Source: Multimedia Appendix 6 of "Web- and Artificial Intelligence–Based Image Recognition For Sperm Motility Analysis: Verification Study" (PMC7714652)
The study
The authors test a smartphone-based home sperm test (Bemaner), in which a phone films semen through a microscope and microfluidic module and uploads the video to a cloud server for analysis by an image recognition algorithm. They compare the algorithm's output with scores given by a male-fertility expert to 47 deidentified user videos.

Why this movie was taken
It is one of six example videos, one for each grade of the expert's scale (0 to 5), which is based on how much of the field of vision is occupied by motile sperm. It is a single view of human semen, which in this system is left to liquefy for 30 minutes and then held between two biochip cups in a space 10 micrometres deep, meant to hold a single layer of sperm. No stain or fluorescent marker is mentioned, and no treatment is described. The donor, frame interval and scale are not given, and no clock or scale bar is visible in the supplied frames.

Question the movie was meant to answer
How many of the sperm in the field of vision are moving, and how much of the field do the moving ones occupy?

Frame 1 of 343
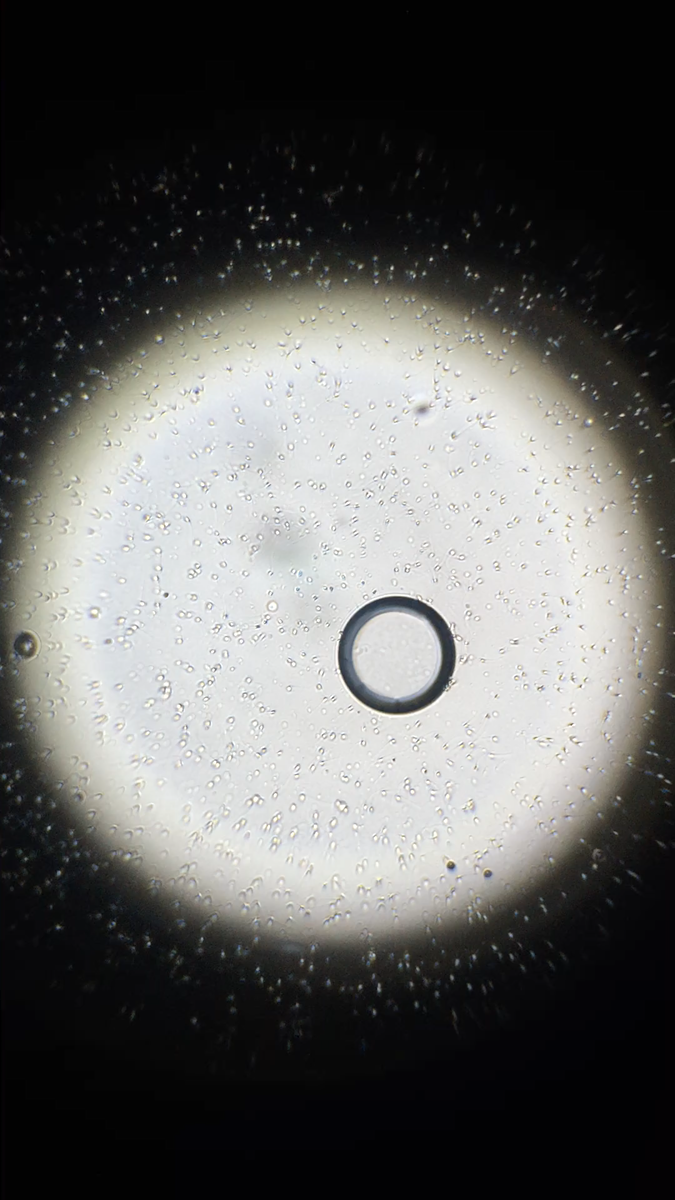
Human sperm are suspended here in liquefied semen, hundreds of them spread mostly singly through a thin layer. Each cell has a compact head carrying condensed DNA, a midpiece packed with mitochondria, and a flagellum. From other work, dynein motors use ATP, supplied by glycolysis and mitochondrial respiration, to slide the axonemal microtubules. That sliding bends the tail in travelling waves that push the cell forward. Liquefaction matters because prostate proteases, notably PSA, cut the semenogelin gel that would otherwise trap the cells.

The contrast is unstained refraction, so the heads stand out as small bright ovals while the thin tails are only faintly visible in places. The sperm are plentiful and fairly evenly distributed, with little large-scale clumping, which fits a well-liquefied sample. They continue beyond the lit circle, where the heads appear as bright points; the comet-like shapes toward the edge are probably lens distortion, not swimming tracks. The large dark-rimmed ring is probably an air bubble, which sperm would have to go around, and the few smaller dark-rimmed spheres may be bubbles or droplets.

A plentiful count says nothing about motility: live, resting and dead sperm can look alike in one frame. The following frames must show which heads change position relative to their neighbours, separating self-propulsion from shared drift.

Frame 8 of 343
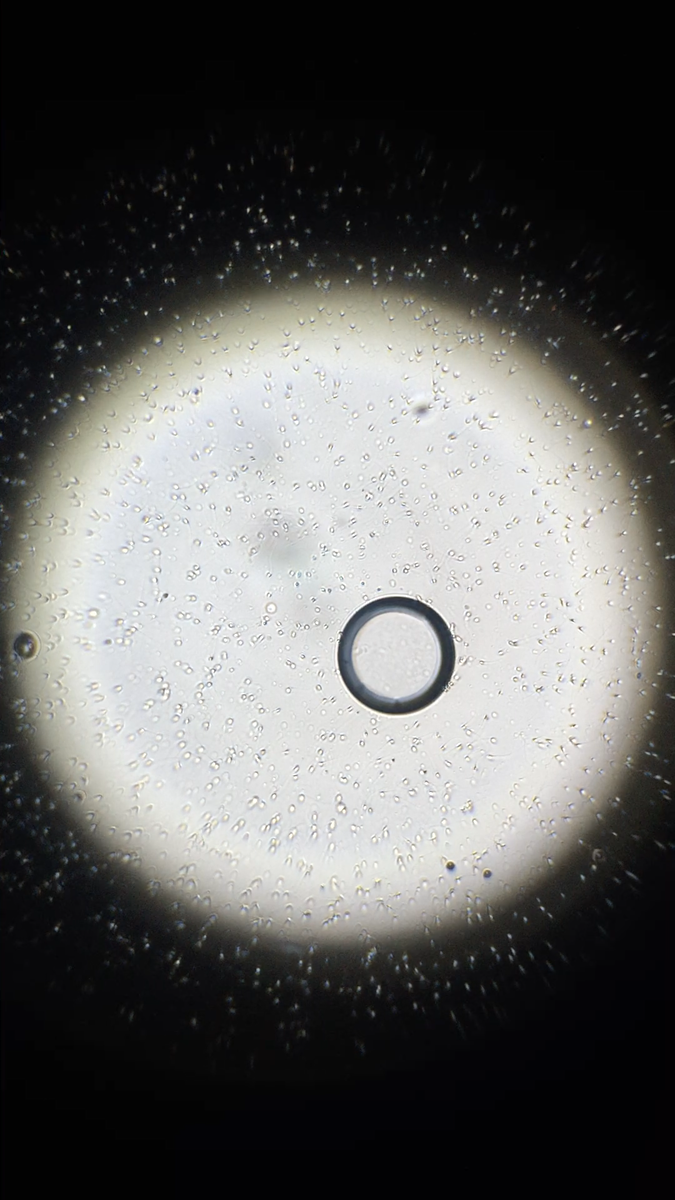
The sperm population already looks mixed, and the whole layer has begun to slide. Most heads, and the large rounded body beside the bubble, have shifted together by about a fifth of a head length, down and to the left, so a slow current is probably carrying the cells. The bubble and the small dark spheres hold their places, but they may be pinned between the chamber walls and so say nothing about flow. Against this shared drift a small minority of heads change their spacing from neighbours by larger steps in other directions. Flagellar propulsion, powered by dynein, is the best explanation for those.

A head that only drifts is not necessarily dead. It may have an inactive axoneme, too little ATP, or a tail that beats without moving it forward. Slow swimmers could also look passive, since the elapsed time is unknown. Longer tracks are needed to estimate the motile share.

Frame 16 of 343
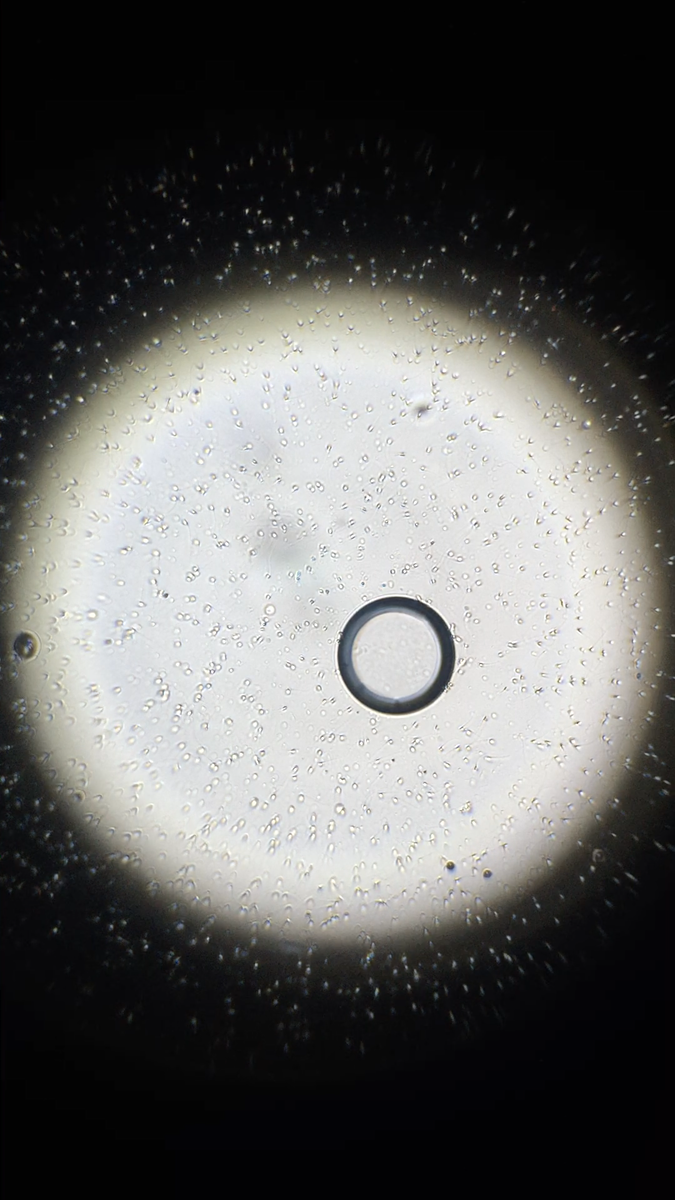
The sperm population remains mixed. Most heads slide together, again by a small fraction of a head length down and to the left, and pairs and small clusters, including those on the left side of the lit field, keep nearly the same arrangement as they go. A minority gain ground on the drift by small steps of their own, probably by flagellar beating. The rounded body left of the bubble drifts with the majority, as a cell or droplet without a flagellum would.

The short steps do not necessarily mean weak swimming. If the phone recorded about 30 frames per second, which is a guess, this interval lasts roughly a quarter of a second. A human sperm progressing at 25 to 50 micrometres per second would then advance only about 6 to 13 micrometres, or one to three head lengths. Heads that merely drift could therefore belong to slow swimmers, cells beating in place or cells with inactive axonemes. The motile share remains unsettled.

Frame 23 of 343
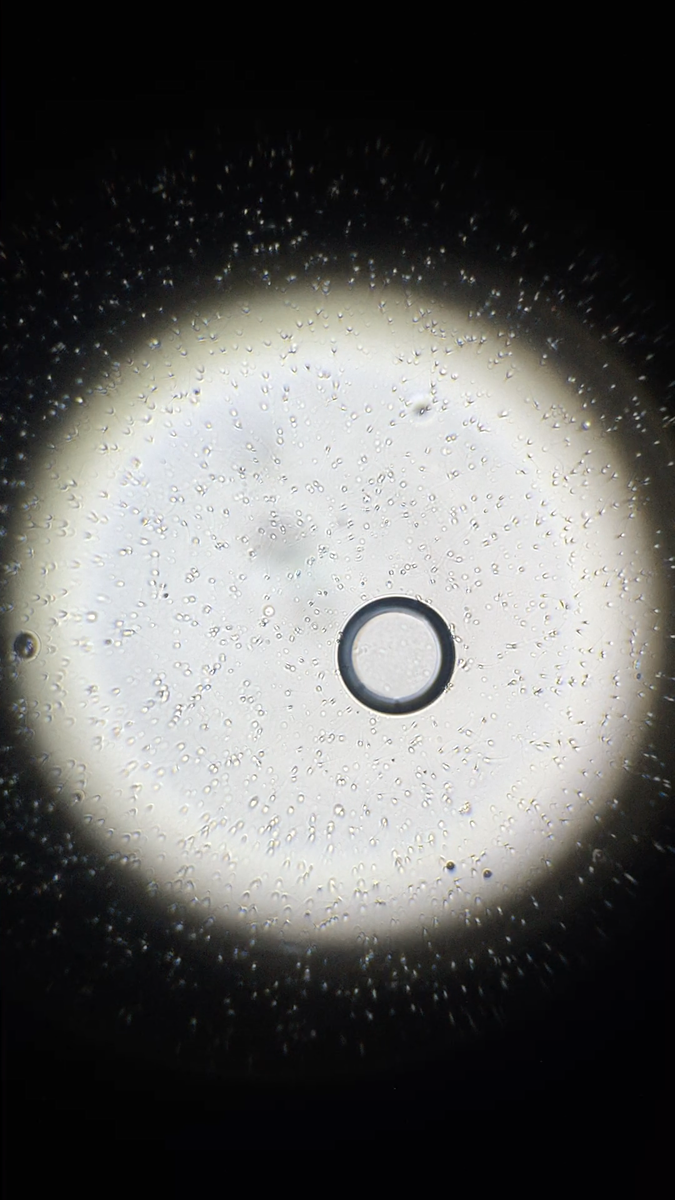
The sperm population keeps its mixed behaviour, with no sign of a general speeding up or slowing down. In the upper left of the lit field a few heads change their spacing from neighbours by small steps, while most, including a small cluster, only slide along with the slow shared drift. It is the change of spacing, not the change of place, that marks the self-propelled cells.

Physics supports that reading. At a sperm's size viscosity overwhelms inertia, so a cell stops almost at once when its flagellum stops and cannot coast. Brownian motion would shift a head by well under its own length in a fraction of a second. Cells that advance by about a head length against their neighbours are therefore probably beating now, with dynein consuming ATP. The converse does not hold: a drifting head may still have a beating tail. The motile share cannot yet be given as a number.

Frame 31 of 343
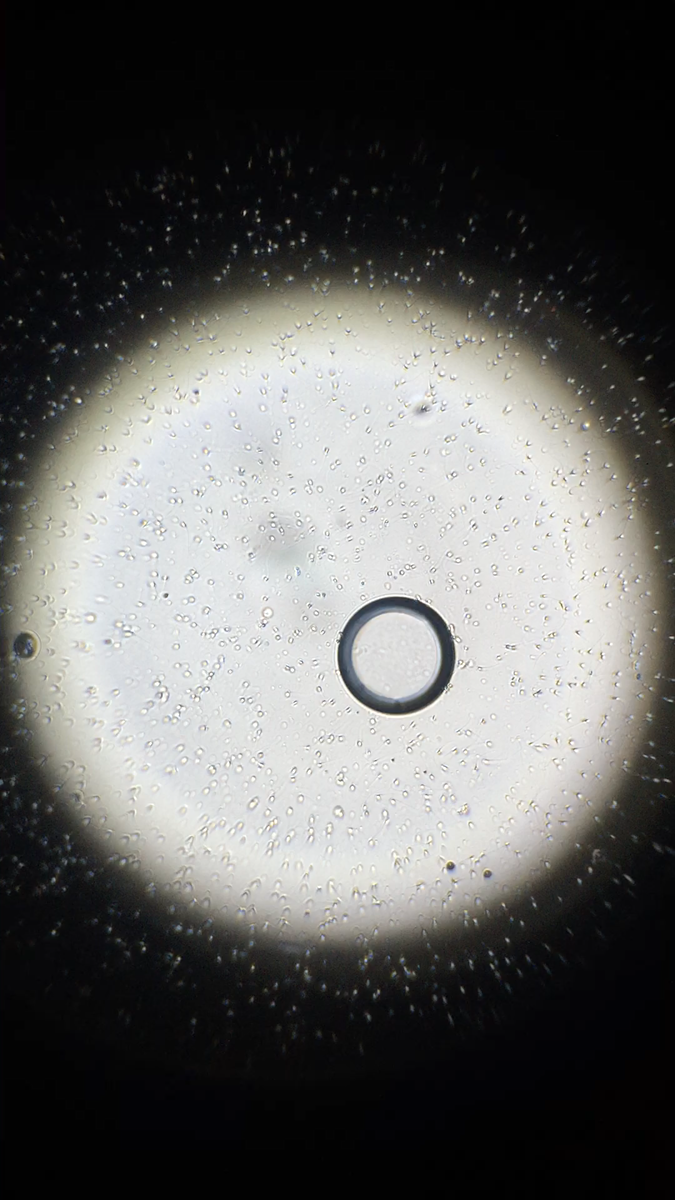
The sperm population has not visibly changed its behaviour, but the slow drift is now plain: since the first frame the rounded bodies beside and below the bubble have each moved almost a head length down and to the left, and most sperm have moved with them. Over about half that time only about one in twenty of the brighter heads gains more than half a head length on the current.

Some of the drifting cells in the upper left show their flagella faintly, straight or gently curved. Those tails keep the same bend from the first frame to this one while the heads slide along. If the recording runs at about 30 frames per second, still a guess, roughly a second has passed. From other work, human flagella beat many times per second, so a tail that holds its curve is probably not bending at all. These cells are therefore better described as immotile than as beating in place: their dynein is inactive, lacks ATP, or the cell is dead. The many heads whose tails cannot be seen remain undecided.

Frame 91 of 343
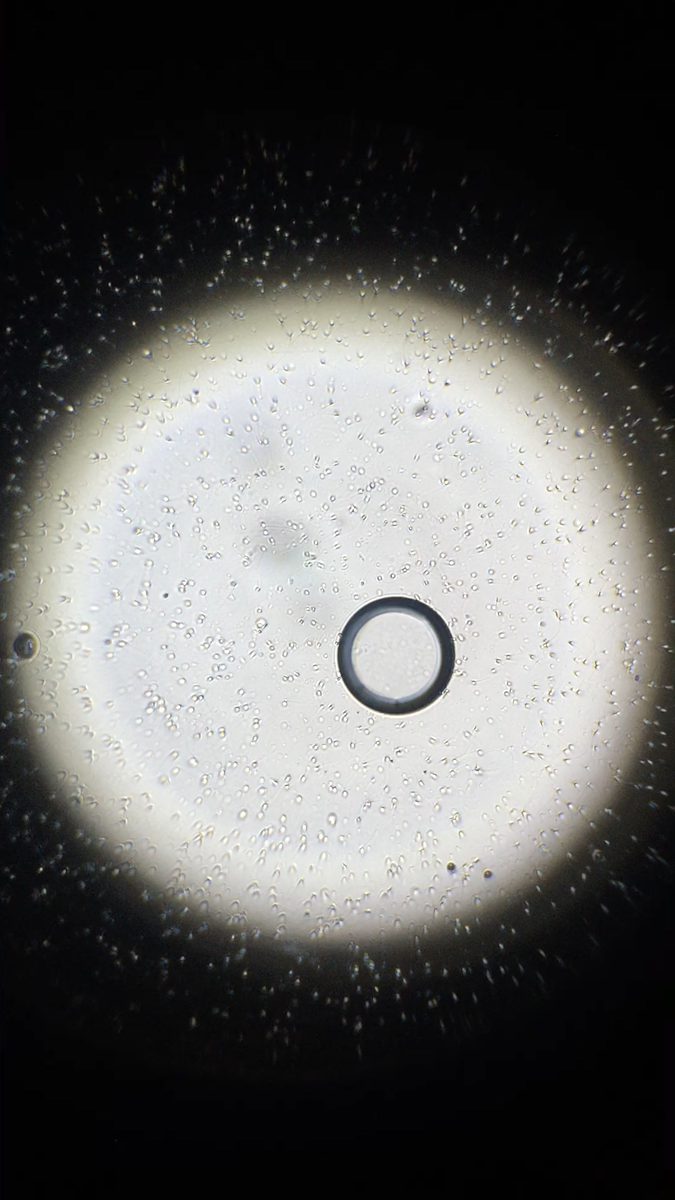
The current has sheared the sperm layer and rearranged it. The rounded bodies left of and below the bubble have each moved a little over one head length down and to the left, and the median sperm about as far. Among roughly 350 heads that can be followed through the interval, most differ from their neighbours only along the line of flow: some run a little ahead, many lag, and about 8 percent stay almost where they were. Sideways they hardly separate. Swimming cells would scatter in every direction, so most of the new neighbour arrangements are passive.

The likely reason is the shallow chamber. Between two walls fluid moves fastest at mid-depth and not at all at the surfaces, so cells at different heights slide past one another, and those that stay put are probably stuck to a wall. The dense group lower on the left drifts along and is still recognisable. The rounded bodies may be leukocytes or immature germ cells, which do not swim.

Some heads do cut across the flow, so swimmers are present, but a change of neighbours over a long gap is poor evidence of motility.

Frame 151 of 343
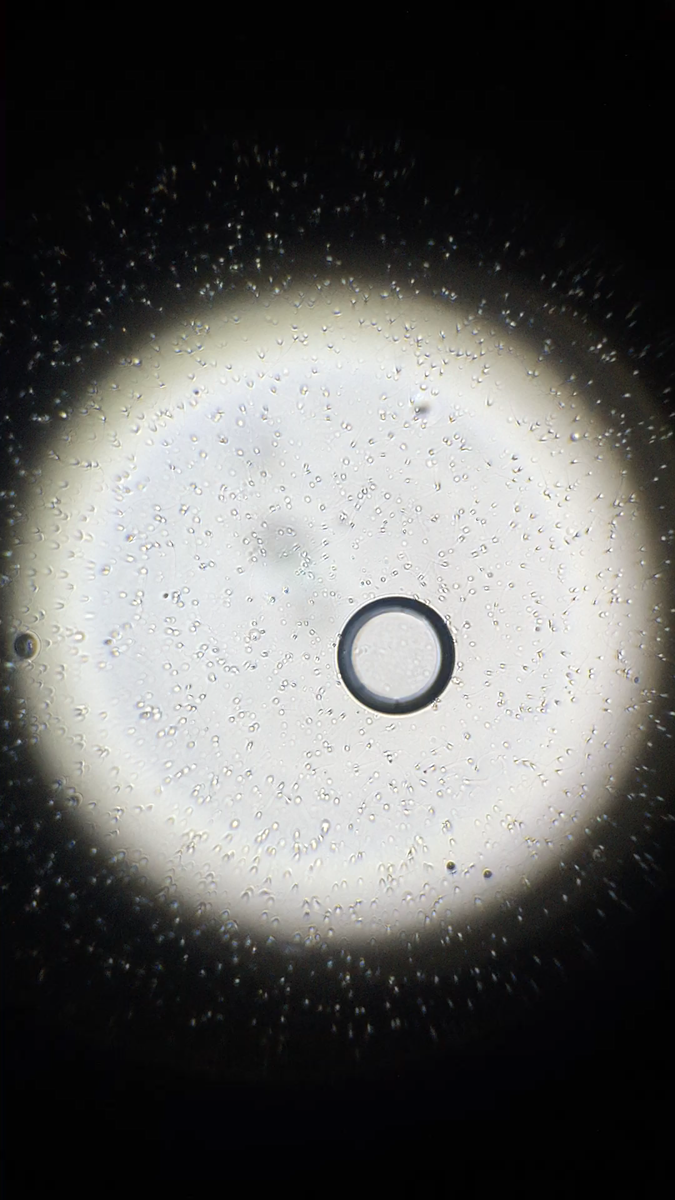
The current goes on carrying the sperm layer while a few cells swim through it. The rounded bodies have moved about another head length down and to the left, and the dense lower-left group has slid with them while remaining recognisable, as passively carried cells would.

One swimmer in the upper left shows how different an active cell looks. Between about frames 121 and 145 its head runs up and against the drift, gaining roughly two head lengths on the flow in 15 frames with its flagellum trailing behind. Around it, several sperm keep straight or curved tails whose bends do not change. Dynein-driven beating is therefore at work in one cell and absent in its close neighbours, in the same fluid. That points to differences between the cells rather than to a medium that stops all of them.

At about one head length per 60 frames, the drift is far too slow to account for such a run. Much of the slower change of neighbours elsewhere still lies along the flow and is probably shear.

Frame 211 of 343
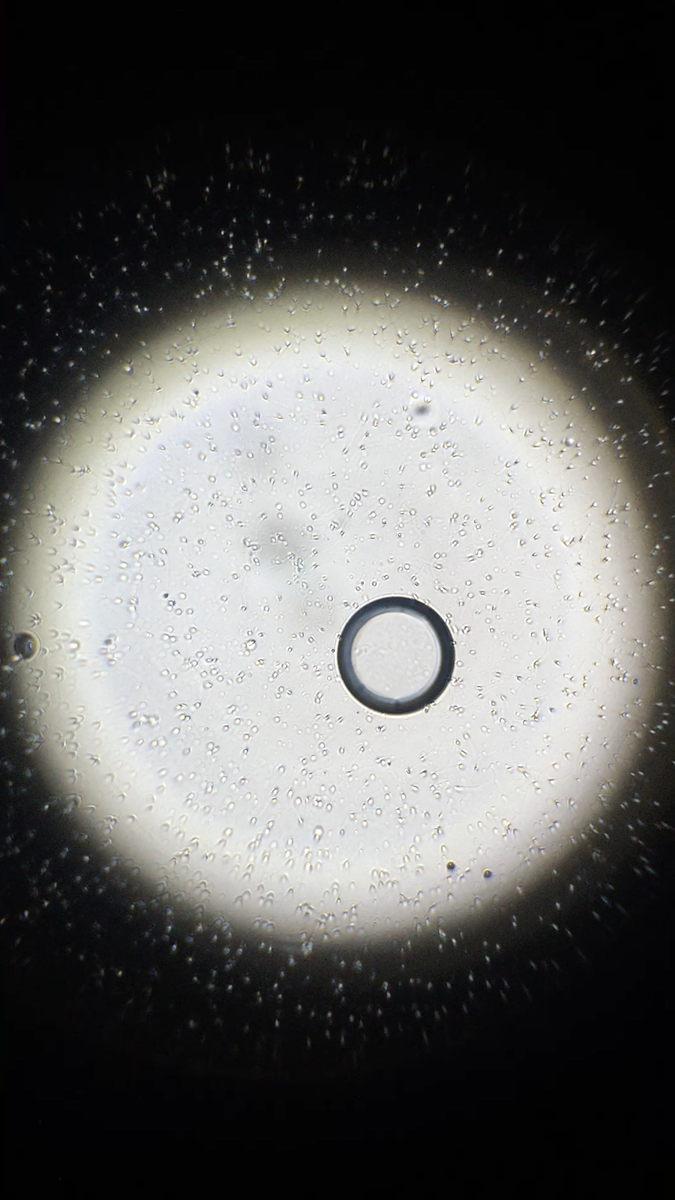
The sperm layer is still being carried by a slow flow while a few cells swim across it. The rounded body beside the bubble has moved about another head length down and to the left, and so have the dense lower-left sperm group and a bright rounded cell far away at the upper right edge of the lit field. Such similar displacement of cells so far apart suggests a broad current, probably fluid still settling or evaporating in the shallow chamber, rather than a local eddy. The flow is a little slower than at the start, which fits settling.

About one head in twenty keeps its place despite the flow and is probably stuck to a wall. Most of the rest separate from each other mainly along the flow, as cells at different depths would, so their changes of neighbour again say little about swimming. The real swimmers are the few heads that move across the flow, and they remain about as frequent as before, about 3 percent of the heads followed over half a second (at a guessed 30 frames per second). Motility has to be judged after subtracting drift; otherwise carried, immotile cells would count as moving.

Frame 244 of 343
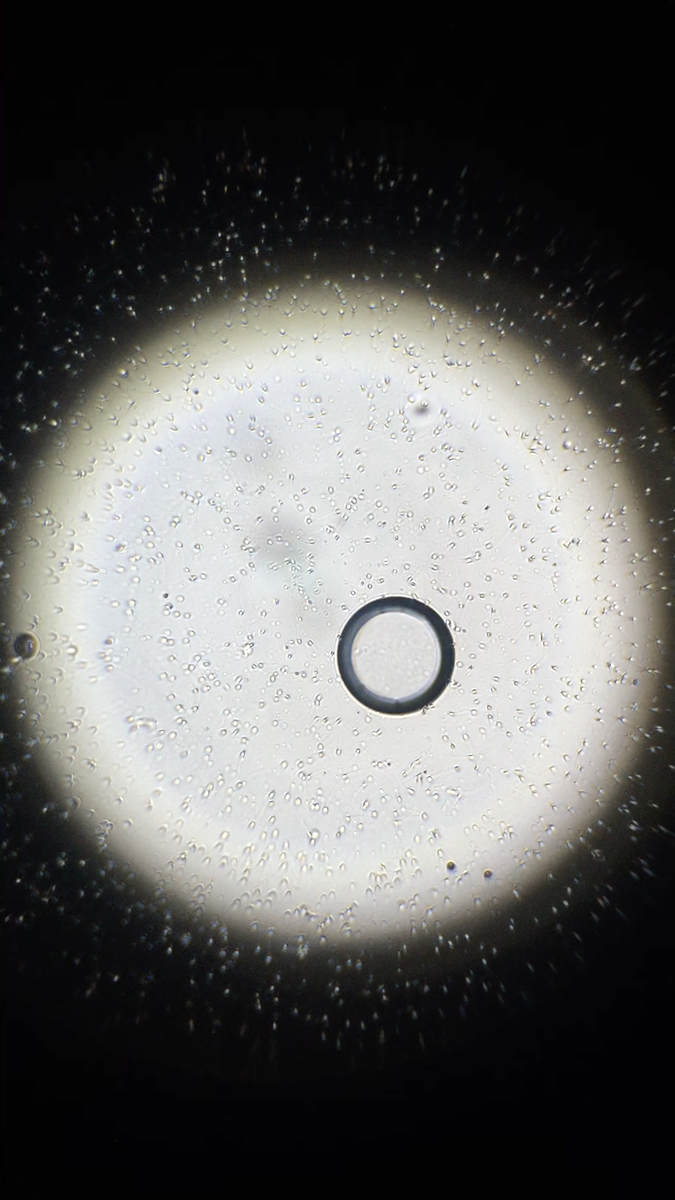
The sperm layer keeps the same two-part motion: a slow current carries it while a few cells swim through the moving fluid. The rounded bodies beside and below the bubble, the bright cell at the upper right and the dense lower-left group have each moved roughly another half head length down and to the left. The current is weakening: it now runs about a quarter to a third slower than at the start. A gradual decline fits fluid still relaxing after loading better than a constant driving force, although evaporation could add to it.

Swimming persists. In the upper left one sperm runs up to a pair of drifting heads and comes to lie against them, its tail shifting from frame to frame, while the tails of nearby cells hold their curves. From other work, the high bicarbonate of semen activates soluble adenylyl cyclase in mammalian sperm, and the resulting cyclic AMP regulates motility [PMC12867704], while fructose fuels glycolysis. Such support probably reaches the swimmers here, but it has not mobilised most of their neighbours, which suggests the defect lies within those cells. This movie cannot test that.

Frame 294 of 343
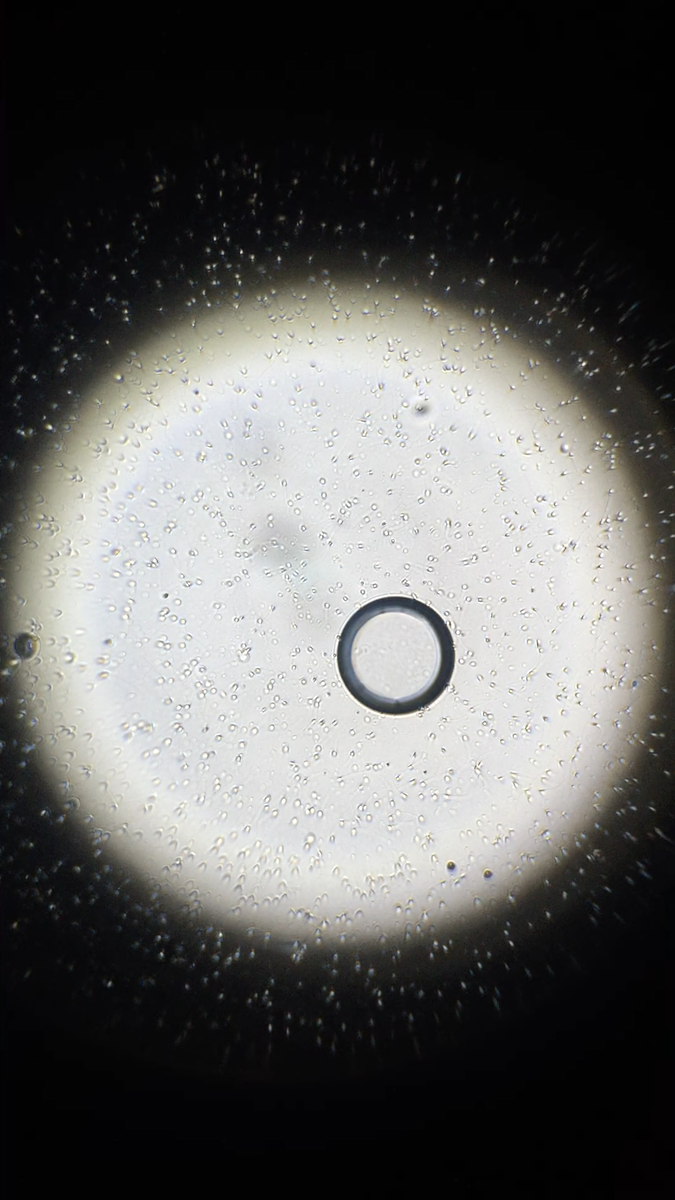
The sperm layer is still drifting slowly while a few cells swim through it. The rounded bodies beside and below the bubble have moved almost another head length down and to the left, with smaller steps the same way by bright cells at the upper left and upper right of the lit field. The dense lower-left group has moved with them, as non-progressive cells would. The current is therefore continuing, still easing gradually.

Most rearrangement over this gap is again passive. Of about 400 heads that can be followed, most separate from their neighbours along the flow and hardly at all across it, and about a tenth barely move, probably because they are held at a wall. That is what shear in a layer about 10 micrometres deep should do, since fluid moves fastest midway between the walls. The upper left is no exception: its heads spread along the flow in the same way. Only a few percent of heads make independent headway over half a second (at a guessed 30 frames per second), about the same share as before, so the population shows no clear loss of motility.

